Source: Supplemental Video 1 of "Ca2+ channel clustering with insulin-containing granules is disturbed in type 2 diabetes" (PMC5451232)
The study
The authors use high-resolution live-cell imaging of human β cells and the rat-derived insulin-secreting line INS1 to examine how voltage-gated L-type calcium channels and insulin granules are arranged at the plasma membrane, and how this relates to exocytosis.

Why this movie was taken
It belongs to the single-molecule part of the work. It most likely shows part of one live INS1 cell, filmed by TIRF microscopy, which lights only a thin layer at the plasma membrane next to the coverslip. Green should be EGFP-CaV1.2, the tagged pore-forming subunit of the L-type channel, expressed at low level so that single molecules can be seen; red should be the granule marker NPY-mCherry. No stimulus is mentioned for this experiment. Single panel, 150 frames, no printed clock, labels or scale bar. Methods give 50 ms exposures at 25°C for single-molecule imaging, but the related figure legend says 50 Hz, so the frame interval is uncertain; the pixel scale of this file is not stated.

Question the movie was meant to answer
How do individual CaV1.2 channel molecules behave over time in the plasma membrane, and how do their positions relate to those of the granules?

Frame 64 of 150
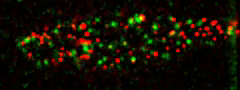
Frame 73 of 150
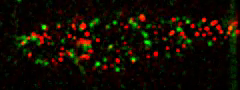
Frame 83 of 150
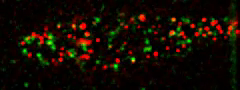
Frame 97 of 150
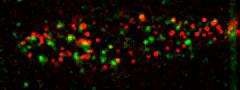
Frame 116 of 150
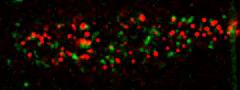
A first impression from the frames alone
The long stay may be kept up by replacement: near-loss at frame 83, then a compact bright spot. At frame 83 the channel signal on this granule is nearly lost, while a broken trail of channel signal reaches toward it from above. By frame 86 the granule is covered again, and around frames 94-107 the signal is especially compact and bright. Inference: one channel may have left or bleached and another may have arrived, so the 117-frame occupancy could belong to a lasting site and not to one lasting bond. EGFP blinking, with the trail a coincidence, is the main alternative.

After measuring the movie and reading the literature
Channel dims briefly; nothing shows it was replaced
A fluorescent calcium channel at one insulin granule dims by about 40% for a single frame and then looks the same again, as several other parked spots in this film also do, so the film gives no good evidence that one channel was swapped for another, though it cannot rule out a closely matched swap.

First, what cannot be tested: the decisive experiment is two-colour labelling, and there is one one-colour, compressed movie with no companion. This is one event at one granule. Two measurements go against my reading and are given below.

The question is whether the long channel stay at a dim insulin granule is one molecule holding on or a site refilled by newcomers. At frame 83 the channel signal falls to 0.59 of its local level, but a normal-width spot remains. At frame 84 it is back at 97 units, against 100 at frame 82. The apparent gap until 86 came from viewing sampled stills. From 94 to 107 the spot is neither brighter (97 vs 92, p=0.26) nor tighter (p=0.96) than just before the dip, though slightly narrower than in frames 28-60 (p=0.02).

Such dips are common. Four others in the same stay are deeper, and frame 61 is a real near-loss. With on/off edges excluded, isolated one-frame dips occur at 6 of 7 other long-lived spots, including one fixed outside the cell; the seventh had only 22 usable frames. Five of the seven dip more often than this granule's channel, two less. The paper's single-molecule traces also fluctuate. Flicker is seen; its cause, such as an EGFP dark state or photon noise, is inferred.

The trail is real but stays 6-7 px away in frames 83-85, when the granule already carries its spot. Neighbours at 4.5-8 px occur in 38% of frames.

Against me: at frames 87-90 the centre sits 0.62 px from its earlier place, toward the trail (96th percentile of other times), with some added flux; its height returns by 91-100. A passer-by overlapping the spot is simplest, but a swap there is not excluded. Dips also coincide with neighbours slightly more than chance (7 of 11, p=0.061).

Power: a lasting 20% brightness change would be detected about 85% of the time, a 10% change only a third. A true second arrival is visible to this analysis, as at frames 108-117, where flux and then width rise.

The source paper already concludes that channels are confined at granules and exchange rapidly with free ones; similar exchange is described for neuronal CaV1.2 clusters. What would be new, a directly seen one-for-one replacement at a granule, is not shown. Verdict: one-frame fluctuation with a nearby passer-by, about 80%; slower exchange at 86-91, about 10%.

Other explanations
1) Replacement by the trail molecule at frames 83-84, about 2%. Against: the occupant is visible at 83 and the trail spot is still 6-7 px away at 84-85 with the site full. Only about 3% of movie-wide nearest-neighbour steps are 6 px or more, mislinks included. At the paper's 160 nm/pixel (scale of this file unstated) 6 px is 0.96 um, far beyond the reported fast D of 0.036 um2/s in 50 ms.
2) Slower exchange at frames 86-91 as the trail merged with the spot, about 10%. For: upward lean at 88, 0.62 px shift at 87-90 (96th percentile), box flux 3334 vs 2944 at 84-86 and 2829 at 91-107. Against: flux no higher than 3266 at 62-82, and y returns to its old value by 91-100. A brief overlap with a passer-by explains it more simply.
3) Global artefact such as focus or frame error, about 3%. Against: whole-field green flat (15.2, 15.5, 15.1 for 82-84), no repeated frames. For: red at the granule is also lower at 83 (61 vs 73 at 82), within its usual range.
4) Short excursion of the same channel and return within a frame, about 5%. Hinted at by the shift at 83 and the weak dip-neighbour association; not shown.

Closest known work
Nearest: PMC5451232, the source paper (opened, passages and figures): same movie and cells; states confinement and rapid exchange at granules statistically, not this event.
PMC5777246 (opened, passages): neuronal CaV1.2, exchange between clustered and diffusive channels, FRAP and quantum-dot tracking; same channel, no granules.
PMC12580110 (opened, passages): CaV1.3 in cardiomyocytes, mobile single channels within lasting clusters, two-colour labelling; nearest to the proposed test.
PMC3548577 (opened, passages): L-type channels confined but mobile in retinal bipolar terminals.
PMC5595989 (abstract only): CaV1.2-syntaxin nano-clusters.
Left as new: only a directly seen one-for-one replacement at a granule, which this movie does not show.

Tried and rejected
Stage drift and repeated frames: none. Lasting step in brightness or width across frame 83: none found, with limited power for changes near 10%. Exchange at the deepest dip, 61: the centre had already moved about 0.5 px up at frame 59 while lit, so the dip does not mark the shift; position also unchanged across 101. Dip-neighbour link: weak, p=0.061. Site brightness vs strip above, frames 62-110: r=-0.08. My first dip count at the off-cell spot included on/off edges; recounted without them in a check. My first statement that other spots dip 'as often or more' was too broad and is narrowed. Two searches on EGFP blinking gave no direct comparison that I opened. Two-colour exchange test: cannot be run.

